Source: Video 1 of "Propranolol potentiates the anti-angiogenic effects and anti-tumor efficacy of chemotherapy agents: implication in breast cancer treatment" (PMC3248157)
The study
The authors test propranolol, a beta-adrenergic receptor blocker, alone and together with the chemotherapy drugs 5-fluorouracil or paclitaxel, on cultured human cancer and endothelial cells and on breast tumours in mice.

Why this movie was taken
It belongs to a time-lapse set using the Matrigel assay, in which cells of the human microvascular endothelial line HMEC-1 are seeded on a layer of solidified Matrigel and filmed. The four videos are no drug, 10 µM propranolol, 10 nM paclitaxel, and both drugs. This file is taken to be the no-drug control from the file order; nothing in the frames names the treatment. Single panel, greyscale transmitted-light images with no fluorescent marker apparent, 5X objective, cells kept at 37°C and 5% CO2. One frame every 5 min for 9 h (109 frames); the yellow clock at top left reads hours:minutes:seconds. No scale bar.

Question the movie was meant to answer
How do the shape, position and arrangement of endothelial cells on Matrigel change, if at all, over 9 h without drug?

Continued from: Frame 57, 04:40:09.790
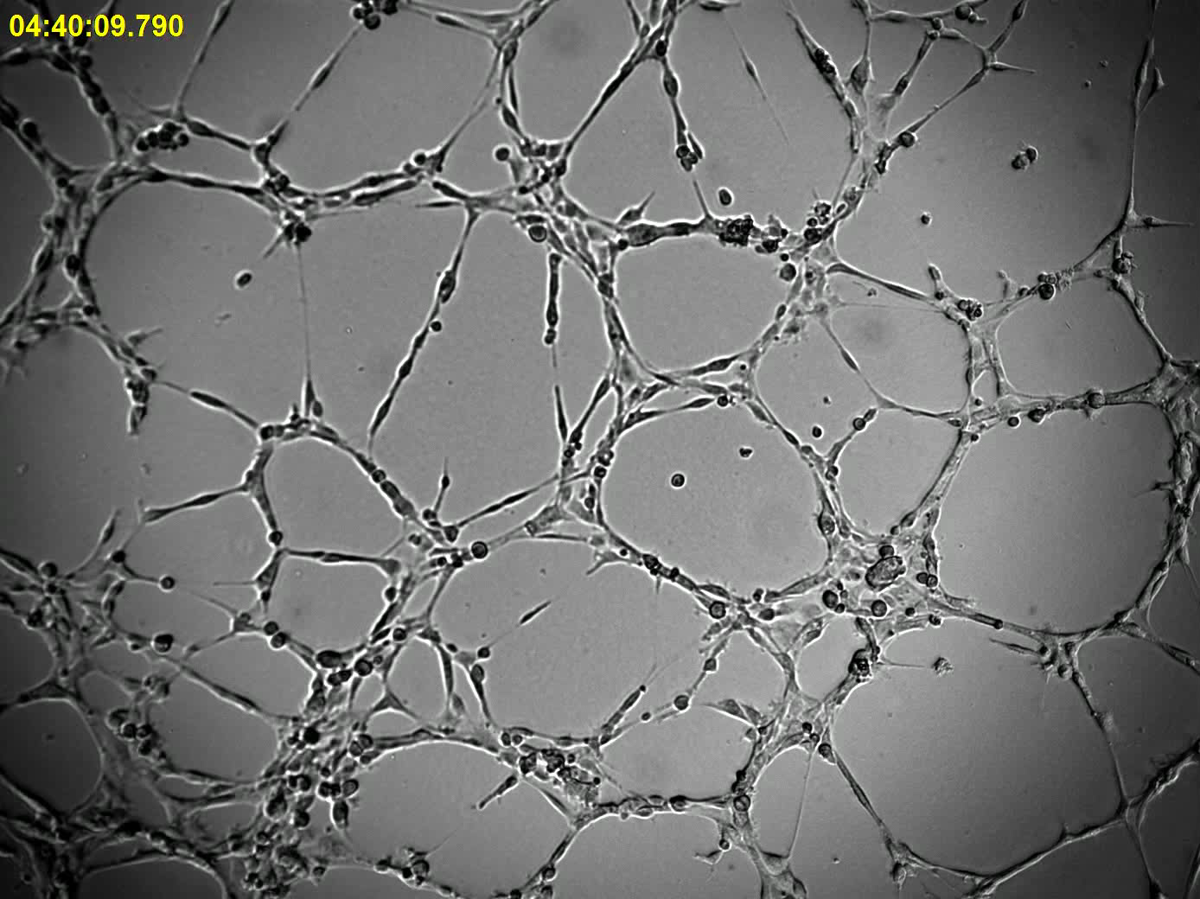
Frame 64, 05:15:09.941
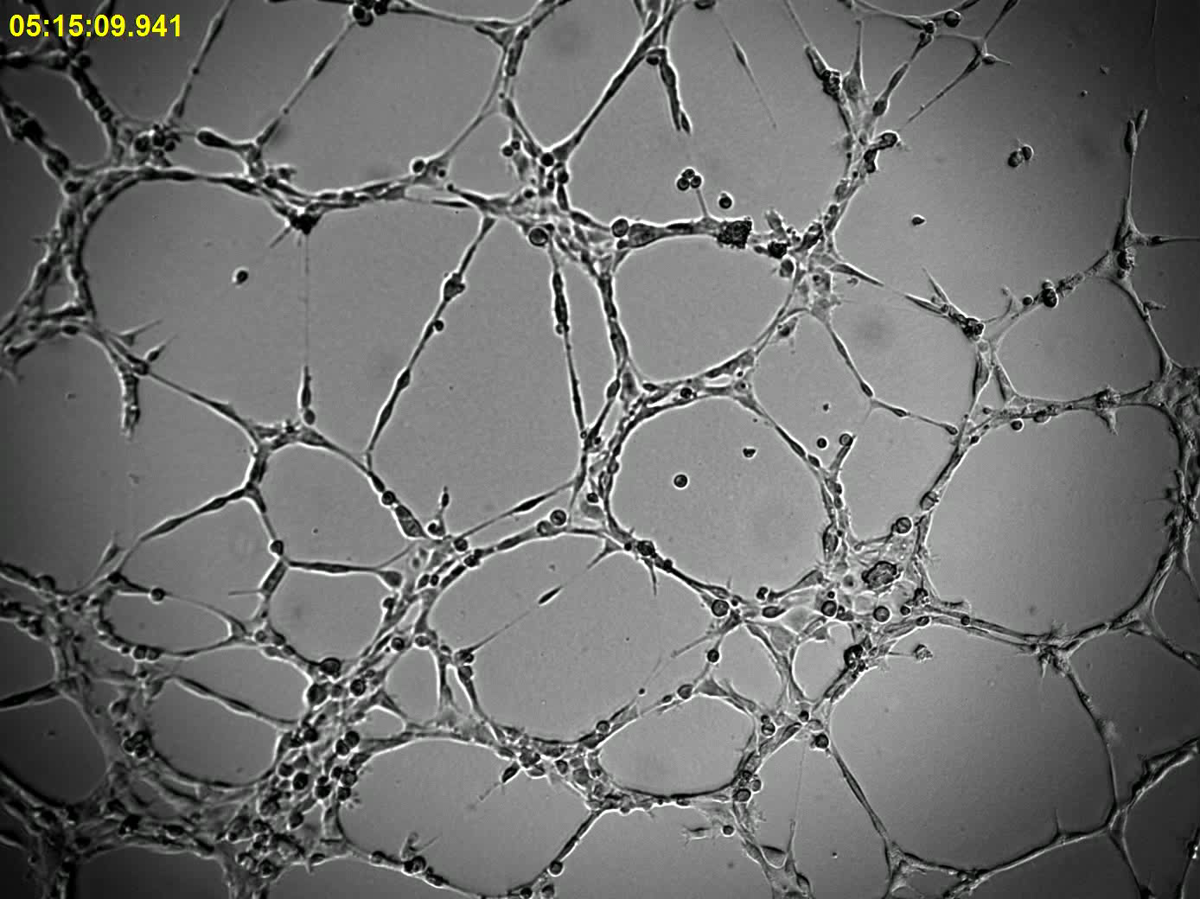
The HMEC-1 network is keeping its overall mesh while still exchanging links, reinforcing some and dropping others. The new thin bridge across the upper mesh thickens and straightens into a continuous strand, so that capture held, and the oval mesh beside it closes. Below the central cord, an oblique chain settles downward as a nearby stellate cell connects to its round-cell row by about 5:00, and together they close a smooth oval mesh. On the left, thin or blind links become continuous cords, one of them now reaching the lower-left cluster. All this fits contact-stabilised protrusions followed by actomyosin tightening.

Other links fail. A different chain, hanging from the upper edge toward the cord that carries the dark granular aggregate, parts from a small group of round cells by 4:50. Its tip draws back slightly while the round cells settle toward the cord below. At the far right, the ascending cord ends blindly by about 5:00. A short side chain beside the right-hand node, the lower arm of a slender three-way junction, separates around 5:05, leaving a stub and at most a fine thread. Recoil suggests these links were under tension, although failed adhesion or active retraction could look alike.

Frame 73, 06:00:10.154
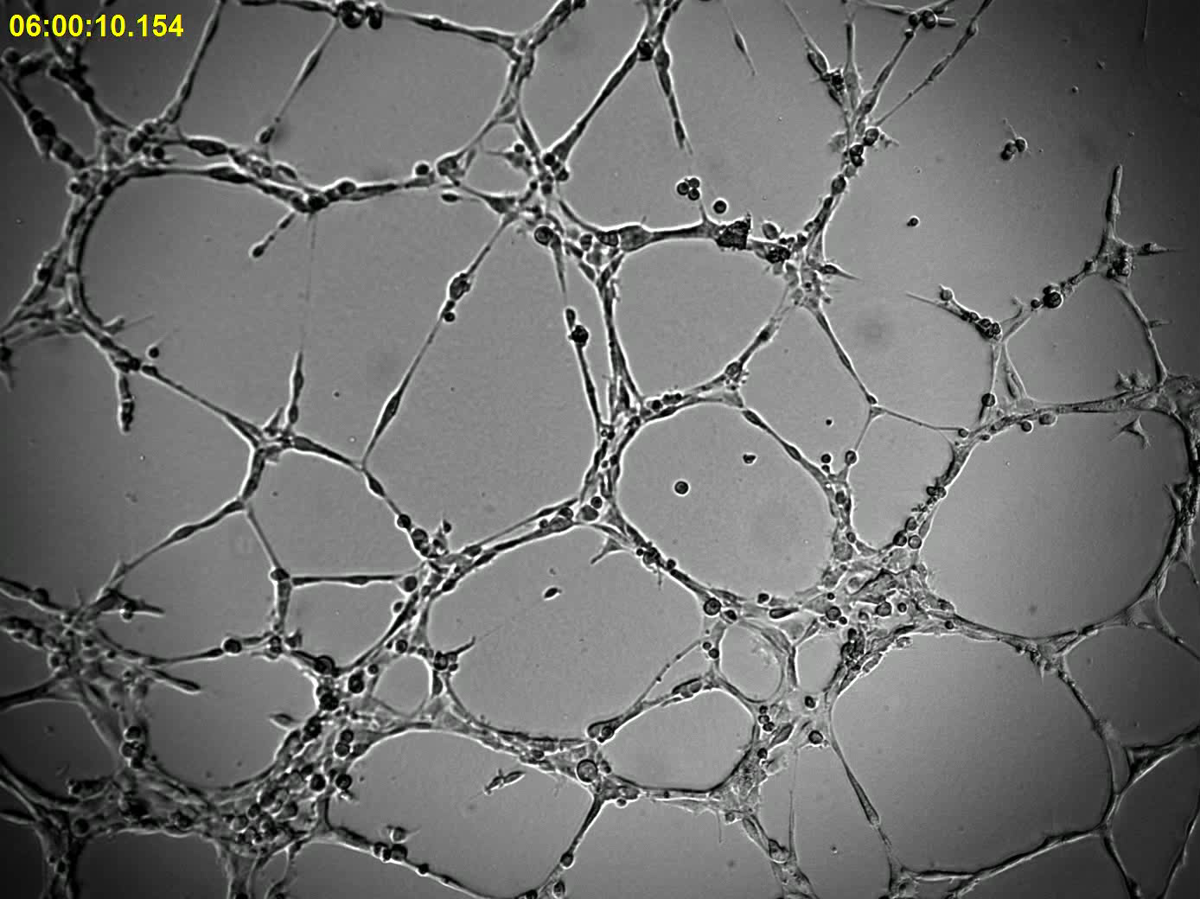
The HMEC-1 network is becoming simpler, as neighbouring cords fuse and poorly supported links give way. Left of the central junction, the two flanking cords zip into nearly one, while slits along the upper-left cord narrow but stay open. This fits continued actomyosin pull with cell-cell adhesion, neither of which is labelled. Meanwhile, the upper-right bridge thins to a thread by 5:20 and parts by about 5:40, leaving spikes on both sides. Two lower-left cords also break, merging small meshes into wider spaces.

Repair and capture continue, though. The side chain that broke from the slender three-way junction at about 5:05 regrows along the fine thread left in the gap and is a solid arm again by about 5:35. In the large upper-left mesh, the tip cell shed around 4:20 elongates while a process extends from its old cord; it shifts toward that process and is rejoined by 6:00, so a lost cell can be recovered, probably by towing. At the right-hand node, the compact granular mass loses its outline among flattened neighbours. It probably contains living cells that respread, although neighbours covering it could look similar. The round cell in the central mesh stays inert.

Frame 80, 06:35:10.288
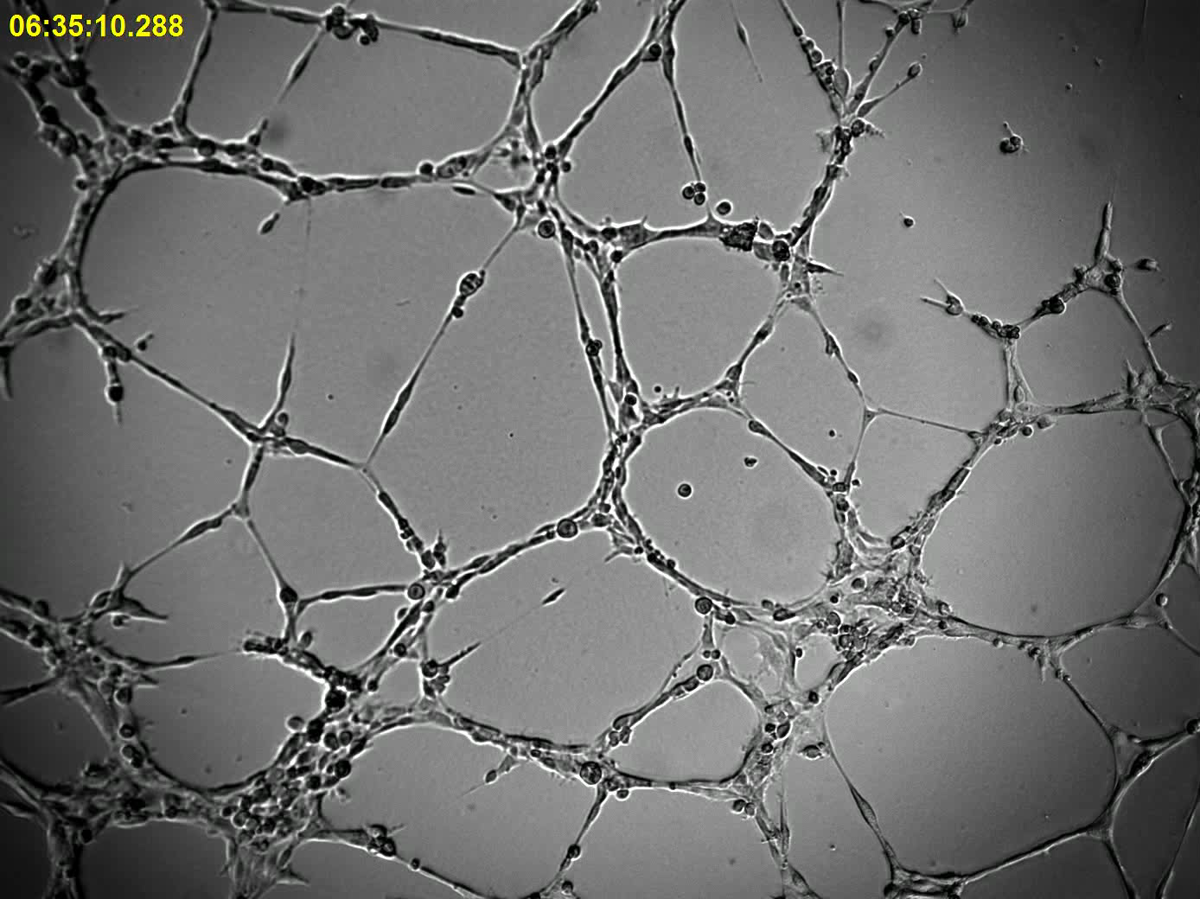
The HMEC-1 network keeps condensing, with few new routes opening. Double strands become single cords along the central cord and, by about 6:20, in the oblique chain below it. A granular clump on one of the two central strands slides toward the junction and flattens as its strand straightens. Actomyosin tension with cell-cell adhesion probably drives this zipping, although gel deformation could contribute.

The captured straggler in the upper-left mesh is drawn closer to its cord, strengthening the case for towing. The hanging upper-central chain extends again and regains its lost round cells, nearly or fully rejoining the bridge below, so a failed link can be retried.

Loss continues: an upper-right link breaks to a short stub, and a lower-left cord thins to a thread as its cells gather at one end. Below the right-hand node, a small oval mesh clouds over with flat, wispy material, perhaps spreading cells or wrinkled gel.

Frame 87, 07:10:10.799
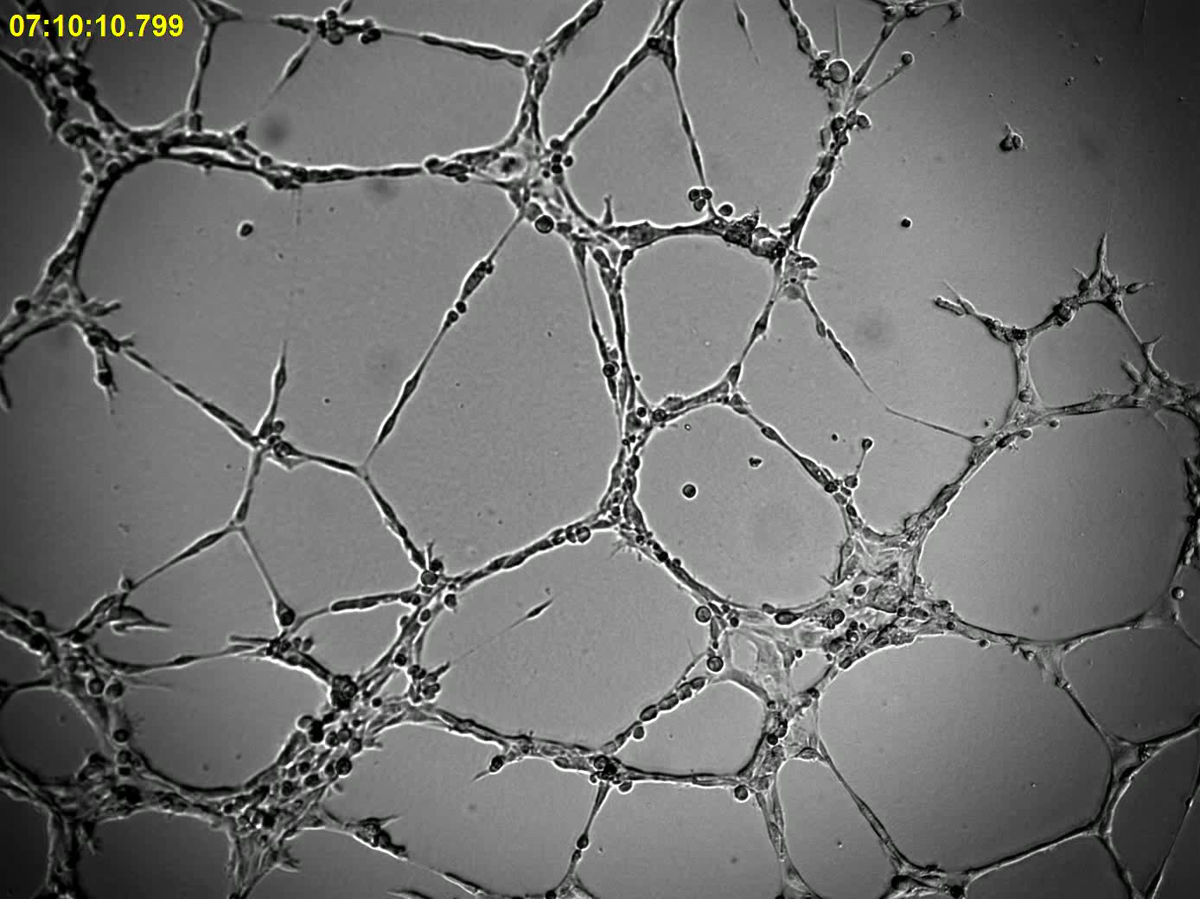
The HMEC-1 network keeps its main cords while losing weak spans, and some cells may still be dividing. At the slender three-way junction left of the far-right cords, the lower arm, already lost once and regained, lets go again between 6:50 and 7:00. Its end cell rounds up on a short stalk, and the other two arms swing nearly into line, joined at most by a very fine thread. That straightening is what release of a pulling arm would produce, so it supports tension in the links.

The straggler in the upper-left mesh separates from its cord by about 6:40, rounds up and drifts away, so the capture I described was temporary. Below the central cord, the thread-linked migrant shortens, then re-elongates slightly toward its chain, still motile.

On the central cord, one large round cell is replaced by two smaller ones between 6:50 and 7:00. This looks like mitosis, though chromosomes are unlabelled and neighbours could mimic it; a rare division would add little to a network built mainly by rearrangement.

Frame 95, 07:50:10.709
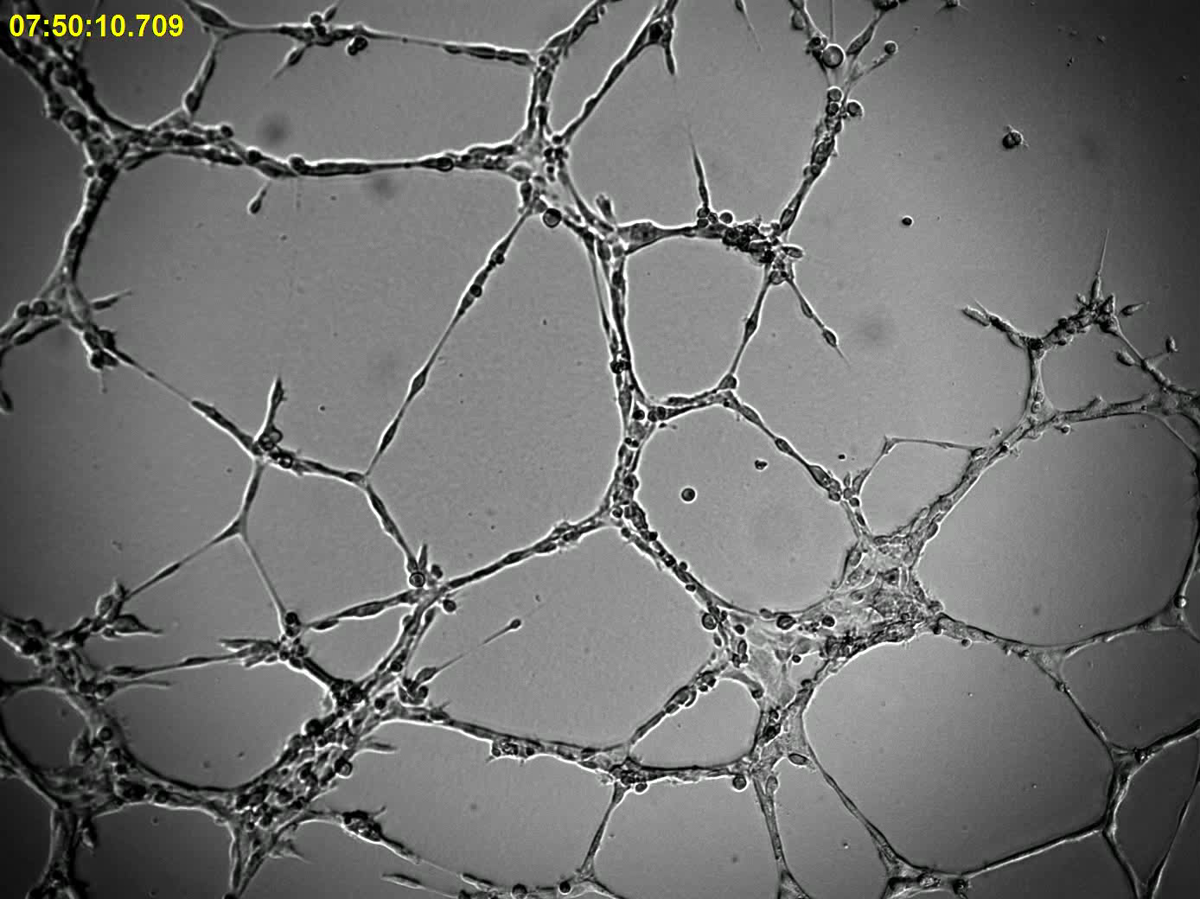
The HMEC-1 cells are reusing broken links, so the mesh keeps changing partners. At the slender junction left of the far-right cords, a fine thread still joins the two aligned arms at 7:15, confirming contact. By 7:25 the cell that had rounded on its stalk has re-extended and joined the right arm, while the upper arm has let go and ends blindly. The new two-armed bridge bends sharply and persists to 7:50. Rounding was therefore reversible, probably a loss of adhesion and tension followed by renewed actin-driven protrusion along the same line; residual matrix tracks could guide it but are not visible.

The hanging upper-central chain snaps between about 7:25 and 7:30, leaving a short stub above and a spike on the bridge below, as expected if a thin link under tension fails. In the upper-left mesh, the straggler elongates by about 7:45 and lies close to the cord on a short stalk, apparently recaptured. The two central strands continue to zip together, so the main cords consolidate while thin spans turn over. Beside the right-hand node, one large round cell breaks into several small, uneven bodies between 7:15 and 7:25; division with vigorous blebbing or cell death could each look like this.

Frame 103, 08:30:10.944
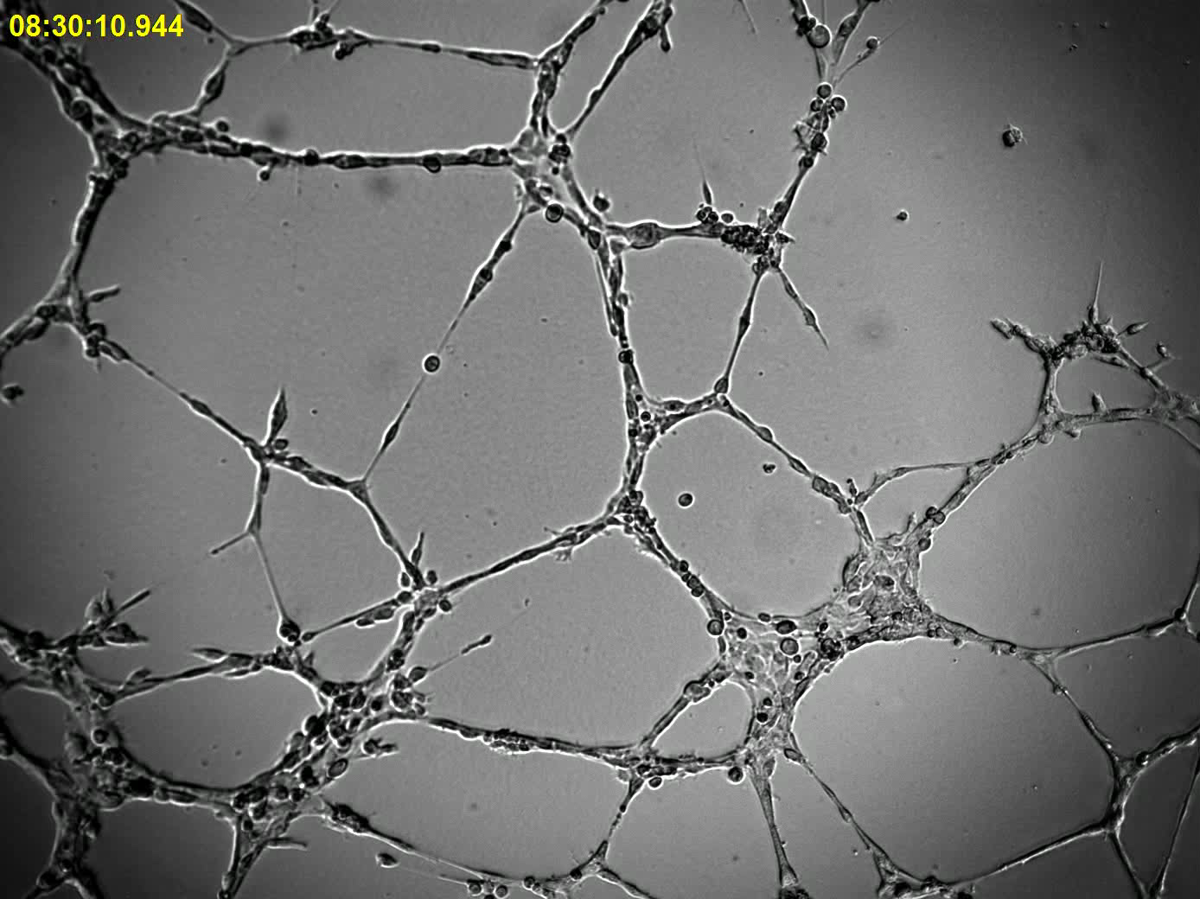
The HMEC-1 network holds its main cords while unsupported ends retract and tension redistributes. Both ends of the snapped upper-central chain shorten, as expected when protrusions lose their partner. In the lower-left three-way junction, one arm parts between about 8:15 and 8:25; only a stub remains and the other two arms straighten, again consistent with released tension. The bridge left of the far-right cords settles from a sharp bend into a smooth arc, so its new link is being pulled taut rather than lost.

Stragglers return: the upper-left cell is drawn right up to its cord, supporting recapture, and the migrant below the central cord moves back toward its chain as its thread shortens.

On the long oblique cord, a spindle cell rounds up by 8:25 yet stays strung on thin threads. Mitotic rounding or weakened adhesion could explain this. On the cord above the right-hand node, a round cell is replaced by two touching ones between 8:15 and 8:20, probably another division. At the left end of the central cord, a round cell becomes irregular lobes at about 7:55, which could be division or blebbing. At the right-hand node, flat cells form a thin, sheet-like patch with rounded cells on it, so spreading continues alongside contraction there.

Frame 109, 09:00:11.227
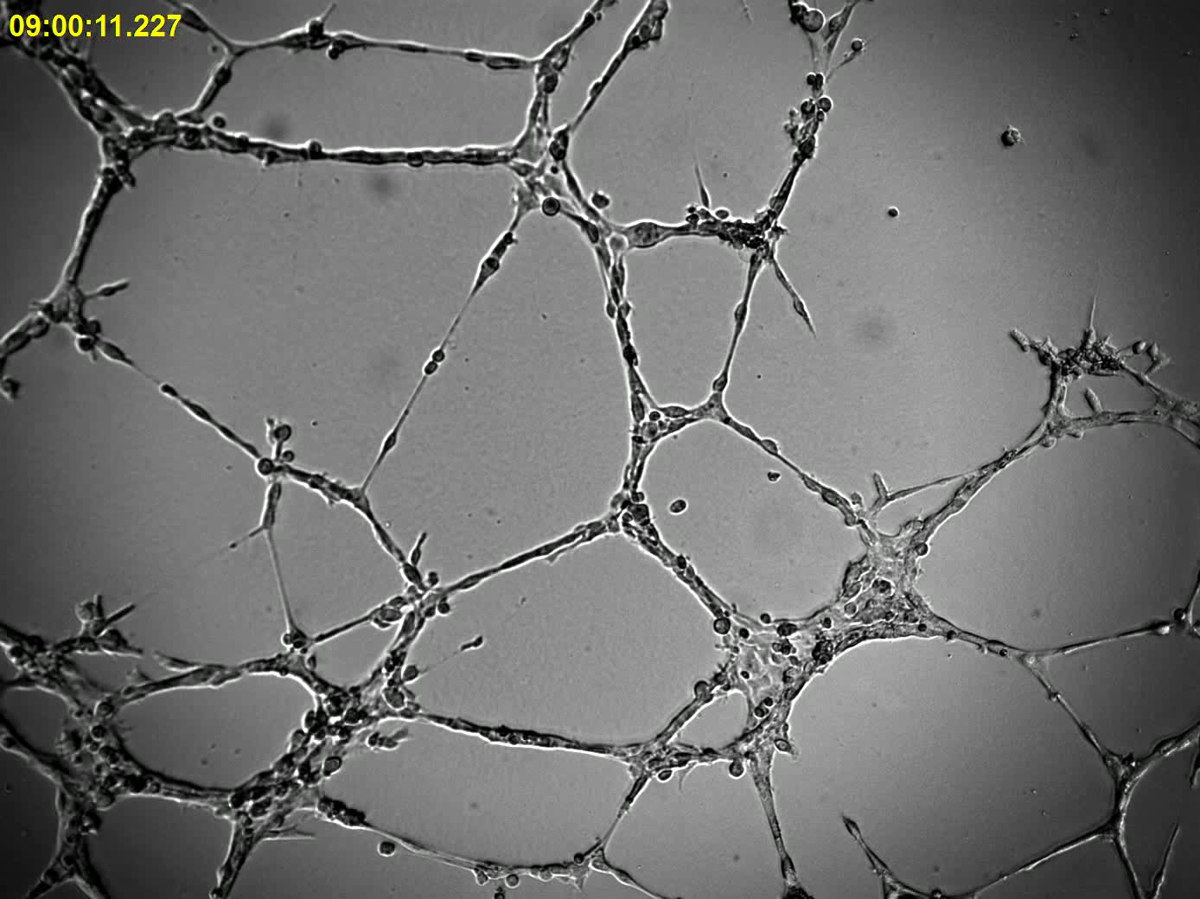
The HMEC-1 network ends the film still turning over. On the long oblique cord, the cell that had been round for about 20 minutes pinches in at about 8:45 and is two smaller touching cells by 8:50, lined up along the cord. This favours mitosis over the weakened adhesion I left open, though chromosomes are unlabelled. The cell apparently divided without breaking its threads, and tension could have oriented the axis.

Elsewhere links still fail. The thin cord descending from the right-hand node parts by about 8:45, and its lower part shortens to a blind end while the upper stub draws into the node, consistent with stored tension. A far-right strand also ends blindly by 9:00. On the left cord, a protruding spindle cell shortens and rounds, while the spiky far-right cluster compacts.

The lone cell of the central mesh, round for hours, lengthens until it is about 1.5 times as long as wide and shifts slightly toward the left-hand cord. It is therefore probably alive and beginning to polarise, although strain in the gel could contribute.

Over nine hours, then, scattered round cells formed cords and closed meshes within about three hours, then consolidated main cords while thin links broke, re-formed or were pruned. Rearrangement did most of this; the lone cell in the central mesh never joined.

